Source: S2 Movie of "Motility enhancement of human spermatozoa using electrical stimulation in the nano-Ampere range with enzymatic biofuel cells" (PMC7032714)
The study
The authors place human spermatozoa in a culture dish with an enzymatic biofuel cell, whose glucose oxidase anode and bilirubin oxidase cathode pass a nano-Ampere-range current through the medium, and examine sperm motility, viability, tyrosine phosphorylation and acrosome status.

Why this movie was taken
It is the 112 nA/cm² sample in a set that also has an unstimulated control and a 250 nA/cm² sample. Sperm were prepared by routine methods including swim-up. Single panel, positive phase contrast, 10x objective, no fluorescent marker. The computer-assisted sperm analysis (CASA) software overlays red and blue track lines and yellow circles; whole tracks are already drawn in the first frame. The paper gives no colour key; by the usual convention of such software, red is probably progressive, blue non-progressive and yellow circles immotile. 25 frames; frame interval not stated. Stimulation was tested at 1 h and 2 h; which applies here is not stated. Scale bar 100 µm.

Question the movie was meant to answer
How do sperm exposed to this current move, in path shape and distance covered?

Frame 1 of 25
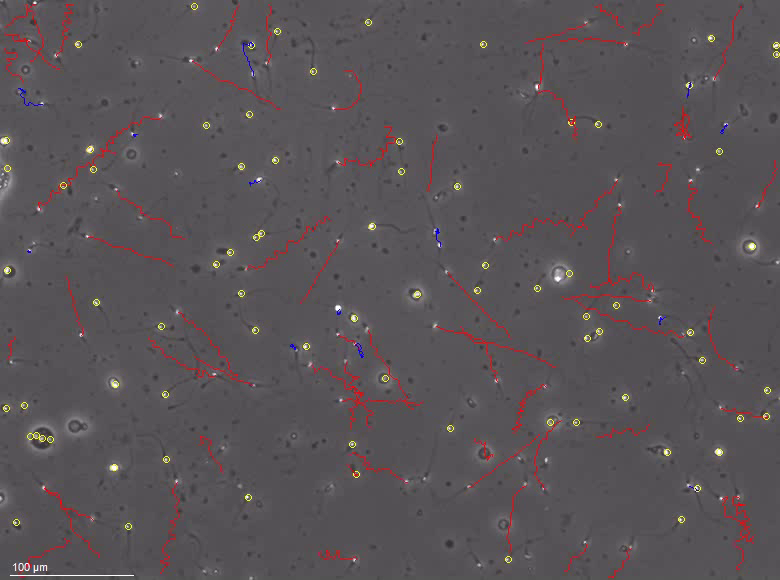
Human sperm swim by bending a flagellum: dynein motors slide its microtubules using ATP from glycolysis and from midpiece mitochondria, while bicarbonate, cAMP/PKA, intracellular pH and calcium entry through CatSper tune the beat. Known work links straighter paths to a more symmetric beat, or to an asymmetric one averaged out as the cell rolls about its long axis [PMC8249298, PMC4354980]; the deep, asymmetric beat of hyperactivation, often accompanying capacitation, gives wide head swings and tangled paths. The experiment asks whether a 112 nA/cm² current shifts cells among these modes, possibly through membrane potential or ion entry, which motility alone cannot establish.

The population is already mixed. Many small, phase-bright heads, some with faint tails, sit at the ends of tracks probably classed as progressive. Some paths are nearly straight or gently curved for roughly 50–100 µm; others zigzag over comparable distances, suggesting strong lateral head movement. A few fold into compact tangles, which could be single cells looping, as in hyperactivation, or several paths crossing. A minority of cells has short, probably non-progressive tracks, and about 70 objects are circled as probably immotile; some circles fall on round bodies or debris, so they overcount immotile sperm.

Since the software has drawn whole tracks in advance, they summarize the recording rather than movement completed by now. Without interval or control, neither speed nor an effect of current can be judged here.

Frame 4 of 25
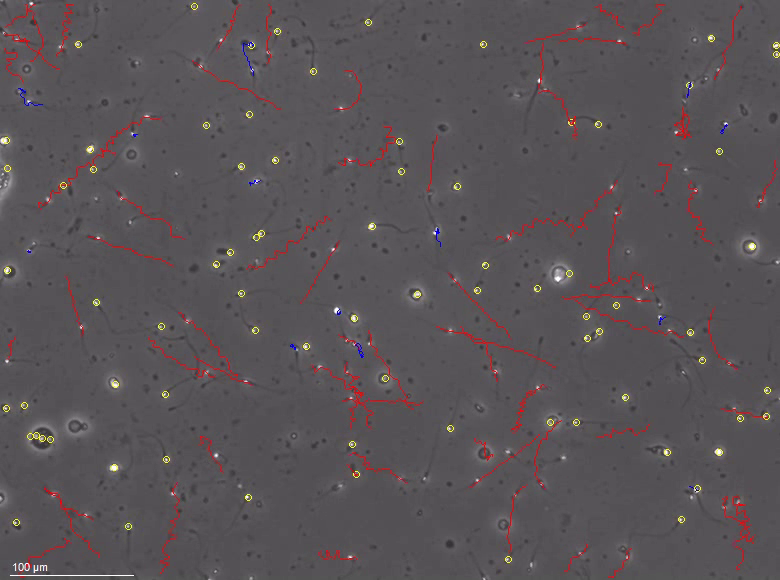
The motile sperm are now visibly swimming along their tracks, most starting from the end where a head sat at frame 1. Neighbours head in different directions while circled cells and debris stay put, so flagella drive the movement rather than drift, and the current imposes no obvious common heading.

Smooth-path swimmers advance in nearly even steps, about 7–13 µm over three intervals. That is close to one-eighth of their full tracks, as expected if they hold a steady pace throughout. Their beat is probably fairly symmetric, or its bias is averaged out as the cell rolls, which this view cannot resolve. Cells on zigzag tracks gain similar ground, but their heads shift sideways as they go, probably from larger-amplitude bending or from rolling with an asymmetric beat; lateral swings on a straight mean path have been explained that way in mouse sperm [PMC4354980]. This alone does not establish hyperactivation.

A few sperm swim with no track beneath them, including one that covers roughly 15 µm near a cluster of tracks, so the overlay misses motile cells for part of their course.

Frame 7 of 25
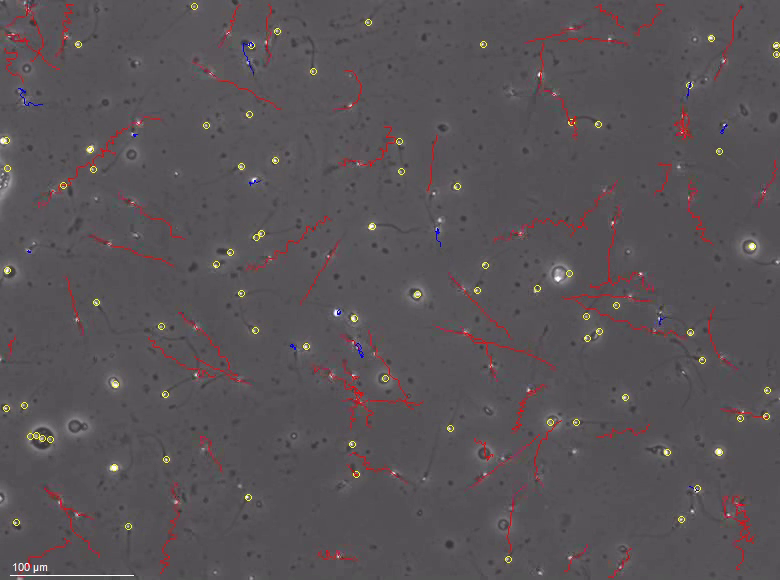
The motile sperm keep the pace they had before. Most tracked heads gain another 7–13 µm over these three intervals, and the nearly straight swimmers have now covered about a quarter of their paths after a quarter of the recording. This supports a sustained flagellar beat with no visible burst or stall. Clips of this kind usually last about a second or less, so a steady pace says little about whether ATP supply could keep up for longer.

Path shape varies more than net gain. Cells on zigzag tracks advance about 8–10 µm, close to the smooth swimmers, probably because wider head swings lengthen the path without stopping forward thrust. One sperm follows a tight arc, consistent with a beat biased to one side in a cell that is not rolling, as seen in mouse sperm [PMC4354980], though swimming near the dish surface can also bend paths.

The short-track class is mixed too: one such sperm moves about 8 µm along its track, and a head near another short track travels a similar distance beyond its end. That label therefore does not mean a weak beat at every moment. Headings remain scattered.

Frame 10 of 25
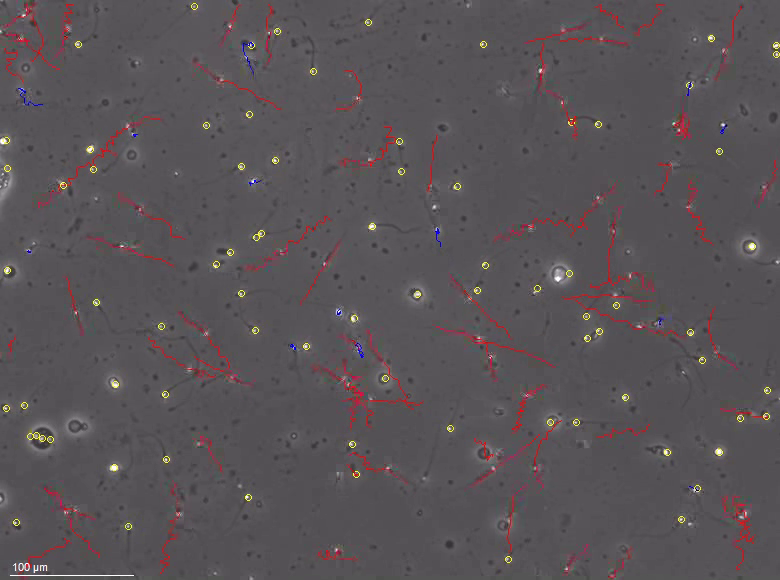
The motile sperm keep up their steady beat, with no general rise or fall in pace. Three smooth-path swimmers gain another 11–13 µm and have now covered about 35–41% of their tracks, with 38% of the recording elapsed, so dynein output looks constant within this short clip.

On one long zigzag trail, two sperm swim toward each other, each gaining about 10 µm, so the trail combines two cells' paths and is not one long journey. Their wider head swings still give good net thrust. A compact tangle beside a circled immotile sperm is also shared: a second sperm has swum in from a short track nearby, and two heads lie about 7 µm apart inside it, so a dense tangle need not mean one hyperactivated cell. The sperm on the tight arc keeps turning the same way, which favours a sustained asymmetric beat or surface-guided swimming over a brief change of direction.

The head beyond one short track moves about 11 µm farther away. It lay on that track at the start and has passed a motionless sperm at the track's end, so the software probably transferred the track to the still cell, and the non-progressive label understates the swimmer's motility. None of this isolates an effect of current.

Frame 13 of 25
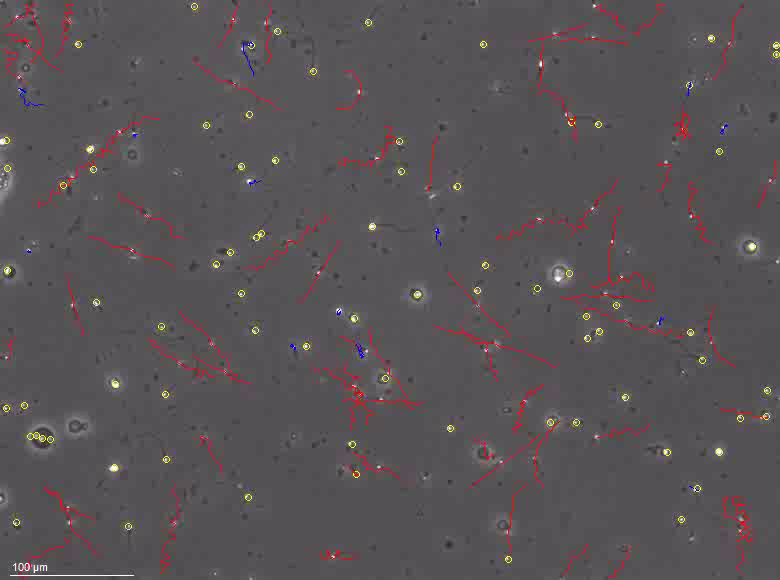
The smooth swimmers are still at a steady cruise. Halfway through the recording, four of them have covered about 46–53% of their tracks, gaining another 9–15 µm. Such even progress fits a regular flagellar beat, symmetric or evened out by rolling, and no pause or surge would suggest a changing response to the current within this clip.

Sperm on compact, folded tracks behave differently: two near the lower edge shift only about 5–6 µm net. Their heads probably swing widely while thrust keeps changing direction, as in hyperactivation, although weak forward thrust or tethering to the dish could also limit progress. In the tangle beside the circled immotile sperm, one of the two heads swims out while the other stays, so only part of that tangle belongs to a cell that turns back on itself. Sperm on extended zigzags still gain about 8–10 µm, so wide head swings alone do not hold a cell back.

Near the centre, two sperm come within about 10 µm of each other and neither visibly turns away. The head that left a short track swims another 9 µm and nears the end of a progressive track, so the software may have split one cell's path in two.

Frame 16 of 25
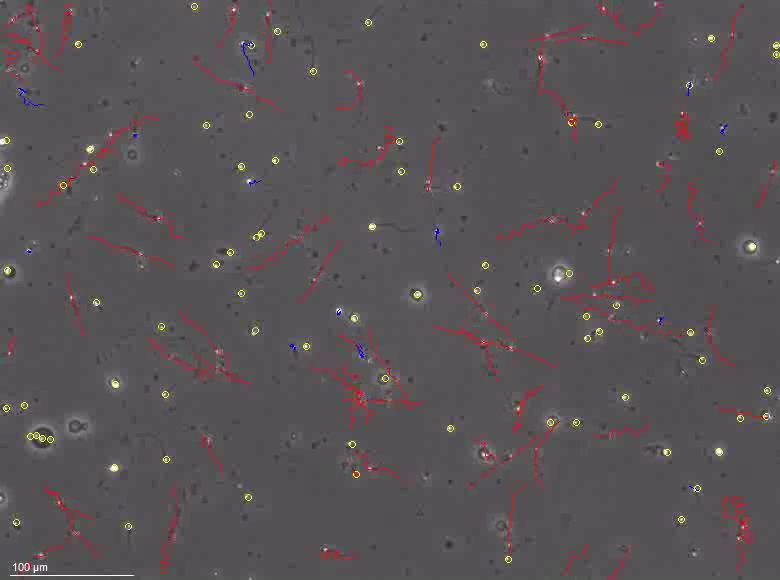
The two sperm that met near the centre have passed and moved apart, from about 10 to more than 20 µm, each keeping to its track. They show no lasting pairing or turning away, so the encounter did not visibly upset either beat; they may have passed at slightly different depths.

Smooth swimmers still cruise. Three gain about 7–12 µm and have covered roughly 59–63% of their tracks with 62.5% of the recording elapsed, so their flagellar output shows no lasting change.

One compact-track sperm near the lower edge now shifts about 8 µm, more than before. That argues against tethering and favours thrust whose direction varies, as hyperactivation can produce, though the beat itself is not resolved. The sperm left in the tangle beside the circled immotile cell makes the point more strongly: it moves about 15 µm back toward the tangle's far end, so it is a vigorous swimmer confined by its turning, not a weak one.

On both extended zigzag trails, the two sperm keep closing, from about 52 to 31 µm on the first and from about 45 to 26 µm on the second, another trail shared by two cells. The sperm that left the short track has reached the progressive track, strengthening the split-path reading.

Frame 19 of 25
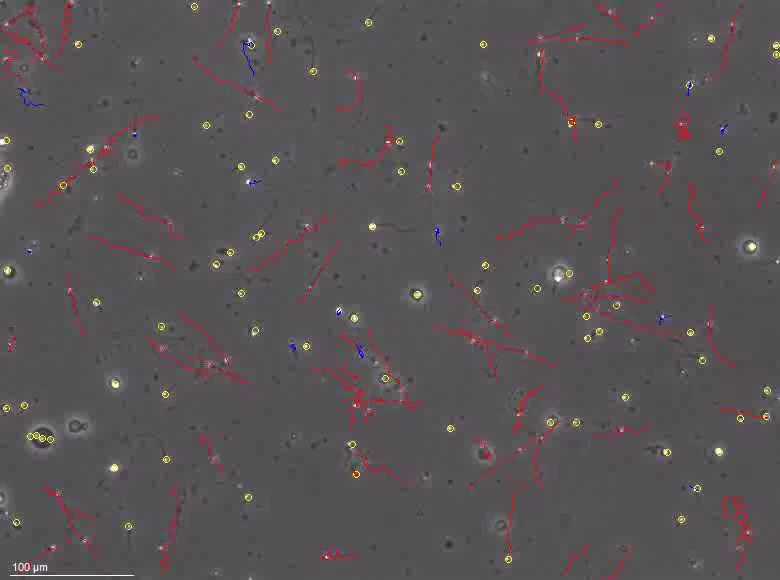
The smooth swimmers hold their pace into the last quarter. Four gain about 9–13 µm and have covered roughly 72–78% of their tracks with 75% of the recording elapsed, so dynein-driven thrust shows no slowing or delayed surge. The clip is probably too short for fatigue to appear, so this neither tests the energy supply nor shows that the current has no effect.

The pair that passed near the centre has separated further, from about 23 to 44 µm, each still on its course, so their encounter left no visible after-effect. On both shared zigzag trails the sperm still approach, closing from about 31 to 15 µm on the first and from about 26 to 16 µm on the second.

The arc swimmer keeps curving the same way, supporting a persistent turning bias. One compact-track sperm near the lower edge shifts only about 6 µm, mostly across its track, consistent with wide head swings that give little lasting headway. The sperm in the tangle beside the circled immotile cell reverses and comes back about 10 µm. Such repeated turning without escape is the closest any cell here comes to the tangled path of hyperactivation, though the flagellar beat remains unresolved.

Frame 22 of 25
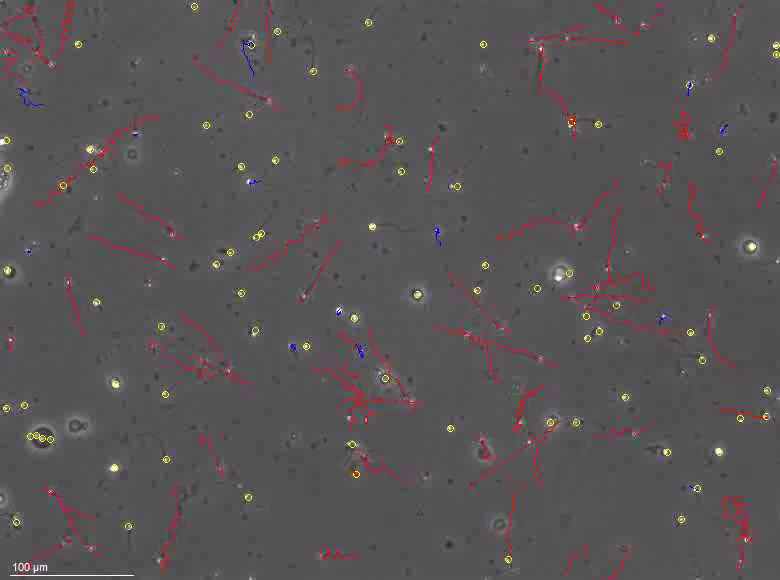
The sperm approaching on both shared zigzag trails now meet: each pair was about 15–16 µm apart at frame 19, and by frame 22 the heads have merged into one bright spot. This supports reading each trail as two cells' paths, but 10x phase contrast cannot show whether the cells touch or overlap at different depths, and they have not yet separated.

Elsewhere flagellar propulsion remains steady. Five smooth swimmers gain about 7–13 µm and have covered roughly 85–90% of their tracks with 87.5% of the recording elapsed. The pair that passed near the centre is now about 63 µm apart, still on course. The arc swimmer bends the same way, while a compact-track sperm near the lower edge gains only about 5 µm. The tangle-bound sperm swims on past the middle of its tangle, covering about 14 µm without leaving it.

One circled sperm with a visible tail has not moved, and its tail kept one shape through the earlier frames in which it was sharp; compression now hides fine tail movement. Its axoneme is probably not beating, but immotility alone does not show that the cell is dead. Meanwhile a sperm without a track swims about 9 µm, so the overlay still misses motile cells.

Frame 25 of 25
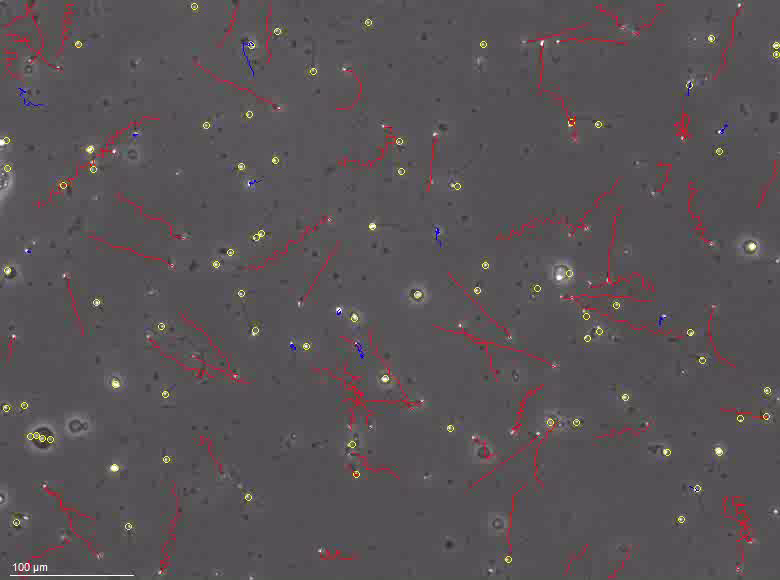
The smooth swimmers finish at the pace they began. Four gain another 10–12 µm and now sit at or very near the ends of their tracks, so flagellar thrust held steady throughout this clip, which is probably too brief to test the ATP supply behind it.

The two pairs whose heads merged on the zigzag trails have separated, to about 20 µm on the first and 14 µm on the second. They probably passed each other, perhaps at different depths, although the mergers hide which head is which; they formed no lasting attachment. The pair that passed near the centre is now about 83 µm apart. The arc swimmer keeps turning but gains only about 4 µm, and the circled sperm with a visible tail remains still.

The sperm in the tangle beside the circled immotile cell ends within about 5 µm of where a head sat there at frame 1. It travelled out and back with almost no net gain, as a hyperactivated cell might, although two heads overlapped there midway and their identities could have been exchanged.

Under this current, fairly straight, zigzag, curved and compact swimming coexist with immotile cells. Control and higher-current movies are needed to tell whether the current changed that mixture, and motility alone cannot identify a mechanism.

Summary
Human sperm swim when axonemal dynein, fuelled by ATP, bends the flagellum; the symmetry and depth of that beat, and how the cell rolls, shape the path. From frame 1 the motile cells leave scattered starting points in many directions, while about 70 circled objects, some of them debris, stay still. Smooth swimmers hold a steady pace: about a quarter of their tracks by frame 7, half by frame 13, three-quarters by frame 19, and the ends by frame 25. That suggests a regular beat, but the clip is probably too brief to test energy supply. Zigzag swimmers keep similar net headway, some compact-track cells gain little, and one sperm curves the same way throughout. Several dense tangles are crossing paths of two or more cells; in one, a sperm goes out and back and ends near where a head sat at frame 1. Two sperm meet near the centre at frame 13 and continue on their courses; pairs on two shared zigzag trails overlap at frame 22 and are separate by frame 25. No general burst, stall or lasting pairing appears. The frame interval is not stated, so these times are frame numbers and speed in µm/s is unknown.

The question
Largely answered for this field. Under 112 nA/cm², most motile sperm take fairly linear paths: about 70 followed cells have a median straightness (net distance over path length) of about 0.8 and a median net distance of about 59 µm per 25 frames. Smooth or gently curved swimmers end about 50–100 µm from their starts, and several extended zigzag swimmers about 60–75 µm away. The arc swimmer ends about 35 µm away and one compact-track sperm about 30 µm. Frames 7, 13 and 19 show steady progress between. The drawn tracks alone would mislead: some trails and tangles combine cells, some motile sperm have none, and circles include debris. Followed the same way, sperm in the unstimulated control movie wander more (median straightness about 0.55, net distance about 27 µm), whereas those at 250 nA/cm² resemble this sample (about 0.8 and 51 µm). Straighter, longer paths with current fit an effect on swimming, but these are single fields, and matching of donor, exposure and frame interval is not stated here. Replicate fields with matched timing are needed.

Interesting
1. Several zigzag sperm advance almost as far as smooth swimmers. They may have a larger-amplitude beat, intermediate between progressive and hyperactivated swimming; one CASA study calls vigorous, side-swinging but still linear movement transition hyperactivation [PMC13635160]. The similar headway is fairly certain; the beat is a guess, since rolling with an asymmetric beat could also produce it. High-speed, high-magnification imaging of flagella, with and without CatSper inhibition, would test it.

2. One sperm turns the same way through nearly a half circle (frames 1–25). It could have a one-sided beat without rolling, as mouse sperm on circular paths do [PMC4354980], a bent midpiece or surface-guided swimming. The turn is clear, the cause uncertain, and it is one cell. Three-dimensional tracking near and far from the dish floor would separate these.

3. Sperm show no shared heading despite the current: about 70 measured headings spread around the full circle, as in the control. The local field may be too weak to steer them, or any response may not be directional. My confidence is fairly high for this field, but the electrode direction is unknown. Heading statistics at known distances from the electrodes, with current off, on and reversed, would test this.

